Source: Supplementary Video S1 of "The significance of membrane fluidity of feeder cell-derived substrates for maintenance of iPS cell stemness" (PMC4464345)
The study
The authors treat mouse embryonic fibroblasts (MEFs), used as feeder cells, with mitomycin C (MMC; stops division, no chemical fixation) or fix them with 2.5, 5, 10 or 14% formaldehyde. They measure how a membrane protein behaves in each and test how well the feeders support iPS cells.

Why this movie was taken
It appears to belong to the single-molecule membrane measurements. MEFs on glass transiently express EGFR-GFP (epidermal growth factor receptor tagged with monomeric GFP), imaged by TIRF microscopy at the basal membrane, 488 nm excitation, 60x objective, 25 °C. Shown in greyscale; bright spots should be GFP signal from single EGFR-GFP molecules. The caption gives no condition; five videos match the five treatments, so the first is probably MMC-treated MEFs, but this is unsure. Single panel, 75 x 75 pixels, 131 frames; acquisition was 30.5 ms per frame, but the movie's playback interval is not stated. No scale bar or printed clock. The coloured strips along the right and bottom edges are not explained.

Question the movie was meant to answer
Do individual EGFR-GFP molecules change position in the feeder cell membrane over a few seconds, and how far?

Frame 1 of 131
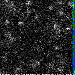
The system is a small patch of the basal plasma membrane of a mouse fibroblast, the surface pressed against glass, in a cell prepared as a feeder for iPS cells. EGFR crosses this membrane once, with its ligand-binding domain outside and its kinase, presumably with the GFP tag, in the cytoplasm. In other living cells, EGFR-GFP diffuses laterally at roughly 0.1 µm²/s (0.16 unstimulated, 0.065 with EGF; PMC6076334), alternating with confined and immobile spells, some of them in clathrin-coated pits (PMC4648588). Formaldehyde would be expected to crosslink receptors to neighbouring proteins, although 1% alone left most molecules of another receptor mobile (PMC5051640); mitomycin C crosslinks DNA, stopping division while leaving the membrane fluid. The movie therefore tests whether receptors still wander, which bears on whether iPS cells meet a fluid or a fixed feeder surface.

At this moment the receptors are sparse: some sixteen to eighteen EGFR-GFP spots stand clearly above the noise, mostly single, with one broader patch right of centre and no cell edge, as low transient expression would give. Their unequal brightness could mean dimers or different depths in the evanescent field, but photon noise alone could produce much of it, and the faintest patches may not be receptors. One frame cannot reveal mobility, so whether this membrane is fluid or fixed remains open.

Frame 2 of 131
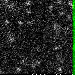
Most of the EGFR-GFP receptors stay where they were. About ten spots, including the pair in the upper left, the one in the lower right interior and those near the lower edge, reappear within roughly a spot's width of their earlier positions. Their brightness, several times the background fluctuation, supports reading them as real receptors. Their return is weaker evidence, because neighbouring frames of this recording share about a third of their noise, so even a noise speck can persist for one frame.

It does not show that they are anchored. If these are consecutive 30.5 ms exposures, a receptor diffusing at about 0.1 µm²/s would move only around 0.1 µm, less than the width of its blurred image. The small changes in spot shape are no larger than the photon noise, so a fluid membrane and a fixed one would look alike here.

A few signals differ: one near the right edge halves in brightness and another appears beside the upper-left pair. GFP blinking or a receptor moving could do this, but noise could too, and one frame cannot separate them.

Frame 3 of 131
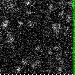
The receptors again mostly hold their places: the EGFR-GFP spots at the top, left of centre and at the lower left return within about a spot's width, so the same molecules have probably been followed for three frames. Over so short a time, this still fits either slow diffusion in a fluid membrane or crosslinked receptors.

The clearest difference is near the left edge, where a second receptor lights up about one spot width from the one already visible. The first keeps its place and its brightness while its new neighbour more than triples, so this is one more emitter switching on and not a step by the first. Some light was already at the new site, so a GFP leaving a dark state is more likely than a receptor arriving. Another signal near the centre strengthens in place while the receptor at the lower right dims only slightly, as GFP intensity fluctuation or noise would produce. None of this demonstrates mobility.

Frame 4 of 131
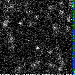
Most EGFR-GFP receptors still hold their places: those near the left edge, left of centre, near the centre and at the lower right return within about a spot's width, and both neighbouring sites at the left edge stay lit.

The main change is in which receptors are visible. The one at the top, followed for three frames, falls close to background, and the one at the lower left fades by about a third. Abrupt loss is what a single GFP would do on bleaching or entering a dark state, and staying dark would favour bleaching. A signal also appears between the top and the centre. It is probably not the lost receptor, because it lies about five spot widths away, too far for ordinary EGFR diffusion if the frames are consecutive. The same place was faintly lit in the first frame and dark in the next two, so a GFP recovering from a dark state explains it better than a receptor arriving at the membrane, though noise could contribute. Whether the membrane is fluid or fixed remains open.

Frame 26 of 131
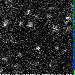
Many EGFR-GFP receptors are now confined to their sites. About 0.76 s has passed at the acquisition rate, enough for a freely diffusing receptor at 0.1 µm²/s to move roughly 0.55 µm, about twice the expected diffraction-limited spot width. Yet signals near the left edge, left of centre, near the centre and right of centre all return within about a spot's width, so the membrane no longer looks equally consistent with free diffusion. Formaldehyde crosslinking would hold receptors this way, but so could actin corrals, clathrin-coated pits or adhesion to the glass side in a living cell, so the treatment stays undecided.

Turnover is in light, not place. The lower-right receptor drops to background within a few exposures after about 0.35 s and stays dark, with no path away, which favours bleaching; the top receptor relights in place, then goes dark at about 0.45 s and has not returned. The receptor just below the centre goes dark for about 0.1 s and comes back at the same site, as a blinking GFP would. One in the lower left, absent at first, lights within 0.2 s and flickers at a steady position, having arrived or left a dark state. The receptor just left of the midline, faint before, is now bright in place, which suggests GFP recovery or a second molecule rather than travel.

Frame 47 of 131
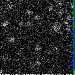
Several EGFR-GFP receptors remain confined. Those at the left edge, left of centre and near the centre keep their sites to within about a spot's width, now some 1.4 s into the recording at the acquisition rate. Free diffusion at 0.1 µm²/s would have spread them about 0.75 µm, so long-lived restraint is more likely, although crosslinking and cytoskeletal or coated-pit trapping still cannot be told apart.

The visible population keeps turning over around these sites. The lower-left receptor has been dark for most of the last 0.35 s, which could be blinking or bleaching. Two receptors near the lower edge, one toward the left corner and one right of the midline, fall to background in place by about 1.2 and 1.3 s, as bleaching would give. The receptor below the left edge has recovered from a dip in brightness at about 0.7 s, and the one in the upper right is lit again where it was in the first frame, so recovery of a GFP fits both better than arrival.

The signal right of centre remains broader than its neighbours, perhaps several receptors sharing one domain or one moving within a small corral. No receptor has made a clear long excursion that can be traced.

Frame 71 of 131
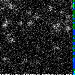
Most EGFR-GFP receptors remain held at their sites about 2.1 s into the recording at the acquisition rate. The receptors at the left edge, left of centre, above the centre and below the left-edge receptor are still within about a spot's width of where they were. Free diffusion at 0.1 µm²/s would give displacements of roughly 0.9 µm by now, so several neighbouring sites are probably restrained, still by either crosslinking or cellular traps.

The receptor just below the centre is bright in place, then falls nearly to background within about one exposure, with no traceable path away. The same site has gone dark and relit before, so a GFP dark state is more likely than bleaching. A receptor between it and the lower right falls to background at about 2.0 s and stays dark, a better candidate for bleaching. One of the two receptors near the lower edge has also faded, more ambiguously.

The upper-right signal is intermittent, vanishing for about 0.2 s and returning at the same place, and the lower-left one relights at its old site before darkening again; blinking at fixed sites fits both. A second receptor is now visible about two spot widths above the one below the left edge, and the two are lit together, so they are separate molecules. The broad signal right of centre remains local but changes internally, so small-scale movement there is unresolved.

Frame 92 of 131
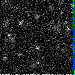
EGFR-GFP receptors are still held at fixed sites about 2.8 s in at the acquisition rate, when free diffusion at 0.1 µm²/s would have carried them roughly 1 µm. Those left of centre, above the centre, below the left-edge receptor and at the right edge remain within about a spot's width.

The receptor just below the centre soon relights at its old site, goes dark again for about 0.2 s and is back once more, so its losses are probably reversible GFP dark states rather than bleaching, though another molecule could have occupied the same trap. Its return in place also argues against wandering while dark. The lower-left signal has likewise returned to the site it lit earlier.

Other sites have gone quiet. The upper receptor near the right edge, among the brightest earlier, drops to background within one exposure at about 2.2 s and has stayed dark; the receptor between the left-of-centre site and the midline and the one at the upper left fade at about 2.5 s with no path away seen; and the broad group right of centre is fainter, as gradual bleaching would give. The left-edge receptor has just dimmed, as it did briefly near 2.5 s before recovering, so blinking is likely there. Crosslinking and cellular trapping remain indistinguishable.

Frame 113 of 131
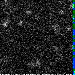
EGFR-GFP receptors remain restrained about 3.4 s into the recording at the acquisition rate, when free diffusion at 0.1 µm²/s would give roughly 1.2 µm of displacement. Signals left of centre, at the right edge and near the lower edge keep their sites to within about a spot's width, and the upper-right receptor has flickered brightly in place.

The left-edge receptor is bright again where it had dimmed, so recovery from a GFP dark state is now more likely there than bleaching, unless a second molecule took the same site. The lower of the two receptors below it and those in the lower left were lost only just now, in place and almost together, without a path away; the upper of the two went dark at about 2.9 s. The one just below the centre has been dark for several exposures. These losses could be blinking or bleaching. A receptor near the top, right of the midline, flickered out at about 3.1 s and has stayed dark, which favours bleaching.

The lower-right receptor has stayed visible at the site it has held since the start, and the one above the left-of-centre site has relit there after a dark spell of about 0.1 s. Sites thus outlast the visibility of individual GFPs, but this does not separate crosslinking from cellular trapping.

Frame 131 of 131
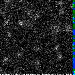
EGFR-GFP receptors end the recording still held at their sites, about 4 s in at the acquisition rate, when free diffusion at 0.1 µm²/s would give roughly 1.3 µm of displacement. The left-of-centre receptor and those at the right and lower edges keep their places, and the lower-right one has brightened in place. Averaged over successive 0.8 s stretches, the steadily lit receptors keep their centres to about a tenth of a spot's width through the movie.

The lower-left receptors are visible again where they were lost, so those losses were probably reversible GFP dark states, unless other molecules occupied the same sites. Below the left edge, the lower receptor has stayed dark for the last 0.5 s, which favours bleaching; the light there now comes from its upper neighbour, relit at its own earlier site. The left-edge receptor has flickered off and on repeatedly. A signal below the lower-right receptor has strengthened at a place that flashed before, too intermittent to judge its mobility.

No long excursion was traced. In another video of the same paper (S4), receptors visibly wander and the pattern is lost within about 20 frames, so this kind of imaging would show movement. Such widespread restraint makes formaldehyde crosslinking more plausible and weakens the mitomycin C guess, but trapping in living cells, the unlabelled videos and the unknown playback interval leave the treatment unproven.

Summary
EGFR-GFP sits in the fibroblast's basal membrane, where living cells usually let it diffuse but where the cytoskeleton, coated pits or formaldehyde crosslinks can hold it. Times assume 30.5 ms per frame. In the first 0.1 s, sparse receptors kept their places, which fits either a fluid or a fixed membrane. By 0.8–1.4 s they were still at the same sites, although free diffusion at 0.1 µm²/s would have spread them about 0.55–0.75 µm. Almost all the light came from about thirty fixed sites, and the left-of-centre one stayed lit through 4 s.

What changed was mainly which receptors emitted light. About 28 sites were active in the first ten frames and 17 in the last ten; around ten went dark and did not recover, as bleaching would give. A site near the right edge flickered in place until about 2.2 s and then stayed mostly dark; its kymograph shows a level band with no sloping track, while the neighbouring right-edge site persisted. The receptor just below the centre went dark and relit in place several times, for about 0.1–0.2 s each, as blinking GFP would. Restraint therefore dominated, by a mechanism the movie cannot identify.

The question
Largely answered for this cell. The traceable EGFR-GFP receptors do not visibly change position over roughly 4 s: averaged over 0.8 s stretches, the steadily lit ones keep their centres to about a tenth of a spot's width, probably some 25 nm or less if the spots are diffraction-limited at about 0.25 µm. The left-of-centre site in frames 1, 3, 47, 92 and 131 shows this best, supported by the below-centre site in frames 3, 47 and 92 and by the kymograph.

The distance is not exact without a scale, and brief movements within a site are lost in noise. A fast receptor could also be missed. Blinking means that a lasting site need not be one molecule. Movement would have shown: in Video S4 of the same paper receptors wander and the pattern is lost within about 20 frames, whereas here nearly three quarters of the short-lag pattern correlation remains after 120. Videos S2 and S3 are also static and S5 is mixed. This immobility suits well-fixed feeders better than MMC-treated ones, but the videos are not labelled by treatment, and light formaldehyde fixation can leave receptors mobile (PMC5051640), so the assignment is unproven.

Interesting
The left edge holds two receptor sites about one spot width apart, and two more lie below them, about two spot widths from each other. Each pair can be lit together, and each site keeps its own place: of the lower pair, the lower one dominates in frame 47, both are visible in frame 92, and only the upper is lit in frame 131. Separately held, blinking receptors explain this better than one hopping (high confidence). Photoswitchable tags and localization of each site would test it further.

The group right of centre stays broad in frames 3, 47, 92 and 131. Its light shifts among several points less than two spot widths apart and it almost never goes dark, which fits several receptors in a coated pit or small corral better than one moving locally (low to moderate confidence). Labelled clathrin, actin disruption and bleaching-step counts would separate these.

Receptors that seem to appear late, as in the lower left by frame 92 and again in frame 131, mostly relight sites used earlier. Dark GFP recovering is therefore likely; delivery to the membrane is possible only if the cell is alive (moderate confidence). Purified GFP immobilized on glass, imaged identically, would give the recovery rate, and blocking exocytosis would test delivery.

